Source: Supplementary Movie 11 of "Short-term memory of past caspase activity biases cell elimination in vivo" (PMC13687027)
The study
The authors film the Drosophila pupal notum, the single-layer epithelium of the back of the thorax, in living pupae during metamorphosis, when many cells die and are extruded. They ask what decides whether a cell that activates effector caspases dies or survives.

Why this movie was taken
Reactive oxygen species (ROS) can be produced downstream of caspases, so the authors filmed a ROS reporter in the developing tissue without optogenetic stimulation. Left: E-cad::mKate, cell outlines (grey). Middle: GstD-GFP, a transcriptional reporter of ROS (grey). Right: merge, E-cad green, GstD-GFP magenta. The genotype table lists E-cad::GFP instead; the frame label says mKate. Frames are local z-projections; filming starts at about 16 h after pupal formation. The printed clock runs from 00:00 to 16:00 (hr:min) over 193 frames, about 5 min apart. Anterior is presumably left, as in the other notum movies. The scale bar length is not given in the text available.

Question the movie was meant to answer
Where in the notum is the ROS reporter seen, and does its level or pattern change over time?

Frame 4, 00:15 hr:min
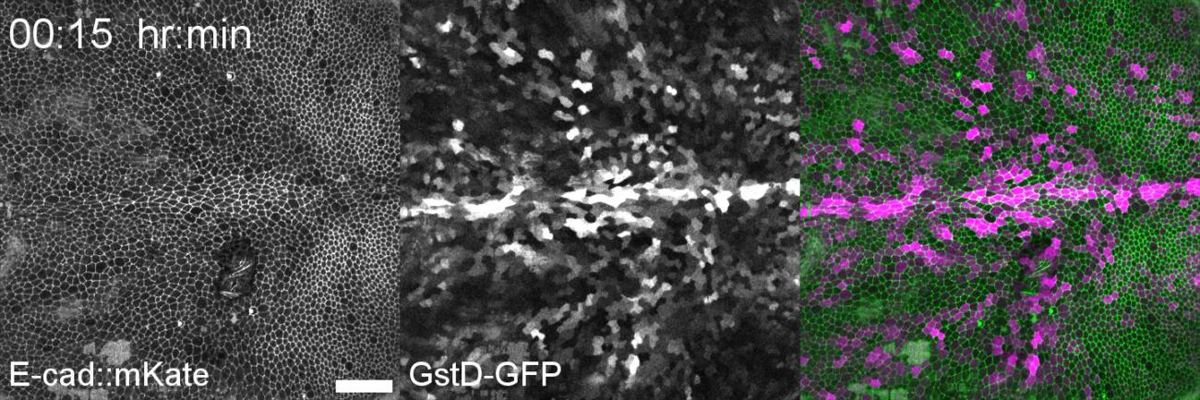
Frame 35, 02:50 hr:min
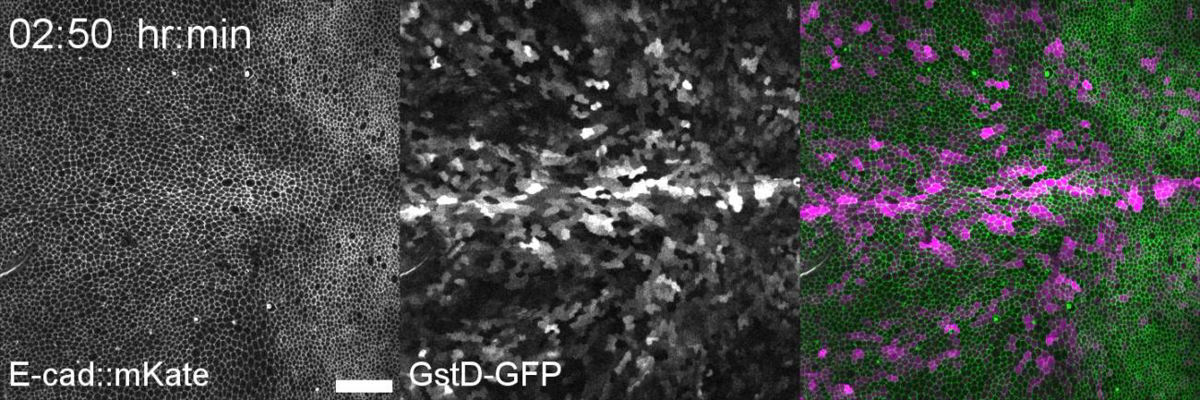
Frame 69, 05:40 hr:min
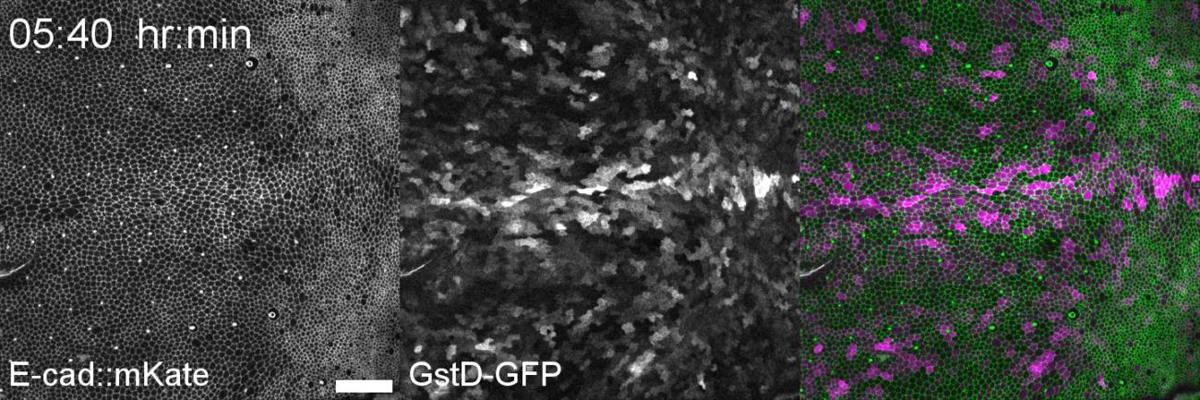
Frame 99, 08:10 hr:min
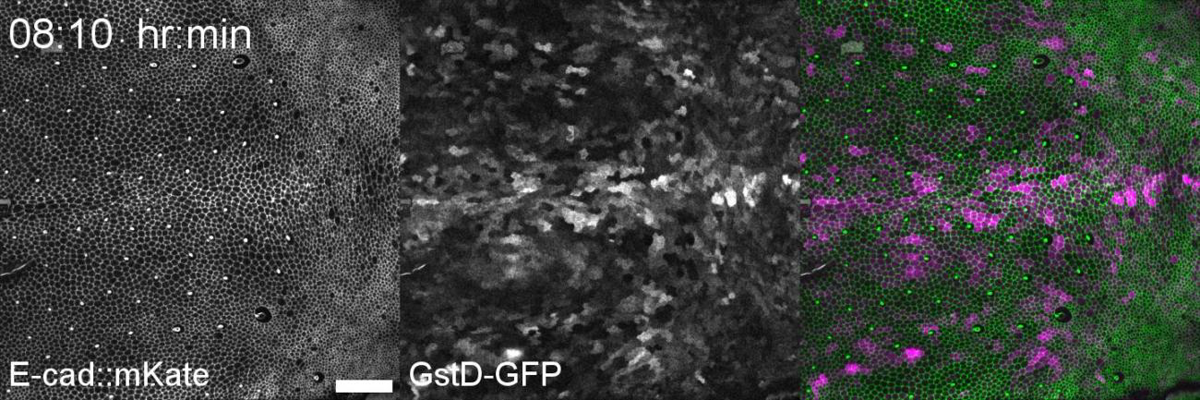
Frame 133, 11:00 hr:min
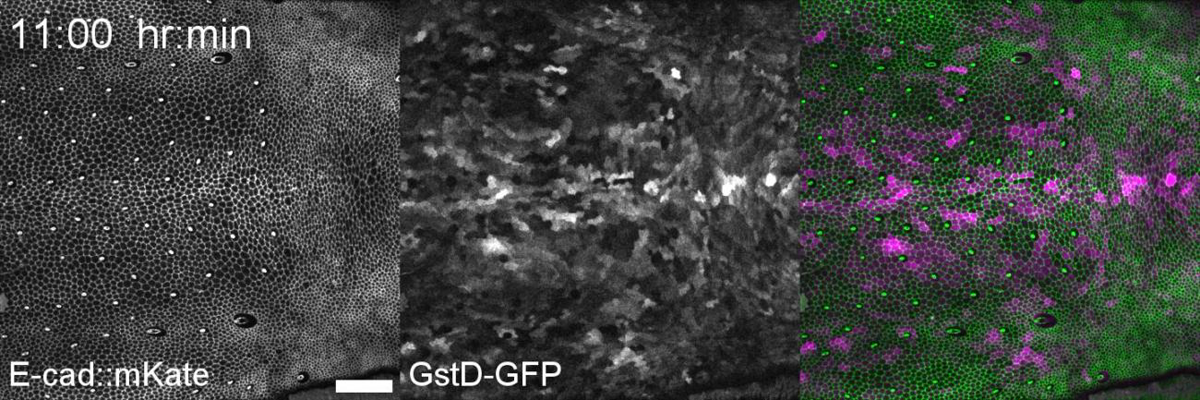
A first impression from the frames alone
Motile, strongly GstD-GFP-positive bodies travel under the epithelium. Seen: hazy bright spots without a matching E-cad outline appear, shift by several cell widths between nearby frames and vanish. The kymograph shows them as short, steep, broken tracks, unlike the nearly horizontal tracks of epithelial cells. The background describes only an epithelial ROS reporter. Inference: these are motile cells, perhaps haemocytes, with high GstD expression or with GFP taken up from extruded epithelial cells. If so, part of the tissue's redox signal belongs to another cell type that may respond to, or clear, dying cells.

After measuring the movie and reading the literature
Moving ROS-reporter bodies pass beneath the fly notum
In one filmed fly pupa, blurred bright patches in the oxidative-stress reporter channel are separate bodies that glide across the fixed cell outlines of the skin layer; they are probably blood cells (macrophages) beneath it, but no cell marker or depth image was available to prove that.

The pupal notum is a single epithelial sheet over a fluid-filled body cavity. This movie asked where that sheet reports oxidative stress. What cannot be tested here comes first: there is no z-stack, no haemocyte marker and no second GstD-GFP pupa, so depth, cell type and replication of this reporter's result remain open.

What is seen: hazy bright patches cover several cell outlines at once and glide over a mosaic that does not change. Five were measured; one at the left edge was dropped because of a projection defect. The four kept are 6-11 by 12-24 um when blurred, against epithelial cells of about 5.6 um. In 17 of 18 fits the E-cad signal changes by 3.1 grey levels or less, the exception being -3.9. Two clear runs cover about 33 um in 20 minutes and 30 um in 30 minutes, while the tissue shifts by less than a pixel per frame. A tracker finds 43 fast fragments against 12 in the inverted control, and 13 against 5 in the upper area, through most of the movie rather than only frames 61-94.

The reporter channel is a maximum projection offset from the E-cad surface, which lets deeper cells into the picture. That explains why the bodies show, not why they travel continuously.

Five other movies were opened. Similar bodies are clear with the JNK reporter TRE-RFP (53 vs 20, 31 vs 9) and faint with a ubiquitous caspase sensor (18 vs 5). They are not clearly above control when the sensor is limited to the pnr domain (7 vs 5, 3 vs 0) and absent in the Diap1 movie (4 vs 4), where detection is poor. One movie was viewed but not measured. An earlier detector failed on TRE-RFP (108 vs 117), and the counts above come from its revised version.

Haemocytes are the likeliest identity. Embryonic macrophages express GstD1-GFP and TRE-GFP as they clear corpses, and migratory haemocytes fill unwounded pupal wings at this stage. Moving puncta at the pupal notum were earlier attributed to haemocytes or fat body cells. Fat body cells also move but are described as giant. The measured speed is below published values, and coarse sampling only partly accounts for that.

The source text, movie legends, review file and Supplementary Fig. 5 do not describe the bodies. Its conclusion about the posterior region is untouched. The finding is a real, modest new case of a known behaviour; its meaning for clearance of dying cells is untested.

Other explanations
1. Fat body cells. FOR: motile, numerous in the body cavity at 16 h, about the same speed as haemocytes. AGAINST: described as giant and polyploid; these bodies are 6-11 x 12-24 um even when blurred, although only part of a large cell might enter the projection. 0.15.
2. Local-projection artefact alone. FOR: blocky patches at the far-left edge and anterior midline, and one of five seeds (left edge) coincides with such a defect. AGAINST: 17 of 18 fits on four bodies show E-cad change of 3.1 levels or less, and paths are continuous. 0.04.
3. Epithelial cells switching the reporter on and off. AGAINST: haze crosses outlines and moves several cell widths in 20 min. Below 0.02.
4. Extruded corpses drifting basally. FOR: many cells are dying. AGAINST: patches larger than an epithelial cell. 0.04.
5. Haemocytes bright only from swallowed epithelial GFP: 0.35 given haemocytes; the S1 result argues mildly against it.

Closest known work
NEAREST: PMC10067972 (opened by keyword): embryonic macrophages activate GstD1-GFP, less so without apoptotic corpses; 18 h APF pupal macrophages show Nrf2-GFP, which rises on wounding. Left as new: a GstD-GFP-bright motile body under an unwounded pupal notum, seen in one pupa, cell type unproven.
PMC10958205 (opened): moving Collagen IV-GFP puncta at the pupal notum, thought by its authors to be haemocytes and/or fat body cells. Same tissue and motion; different label.
PMC4912690 (opened): TRE-GFP (JNK) rises in embryonic macrophages as they clear corpses; parallels the TRE-RFP bodies of S10.
PMC6101747 (opened): many migratory haemocytes beneath unwounded 18 h APF wing epithelium.
PMC6113741 (opened): pupal fat body cells are motile, at about haemocyte speed.

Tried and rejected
Results that went against the reading: (a) the first detector, with thresholds scaled to noise, gave as many tracks inverted as upright in S10 (108 vs 117), weaker contrast in S11 (19 vs 7) and none in S17 (0 vs 0), while S1 gave 20 vs 8 slow in-place tracks; (b) it was then replaced by absolute thresholds chosen per movie plus a speed cut, so the a check counts come from a detector adjusted after seeing; (c) inverted controls are still 26-38% of the upright counts in S11 and S10 and 28% in S17; (d) S15 shows no excess (4 vs 4), although 10 synthetic bodies there raise the count by only 5-6; (e) S1 is not empty (7 vs 5, 3 vs 0); (f) body C at frame 86 shows an E-cad change of -3.9 levels, one B fit failed, and one of five seeds fell on a projection defect; (g) long single-seed tracks in a check switch between bodies and onto midline cells, so their path lengths are not used. Not run: random-position E-cad noise reference; contact analysis between bodies and extruding cells.

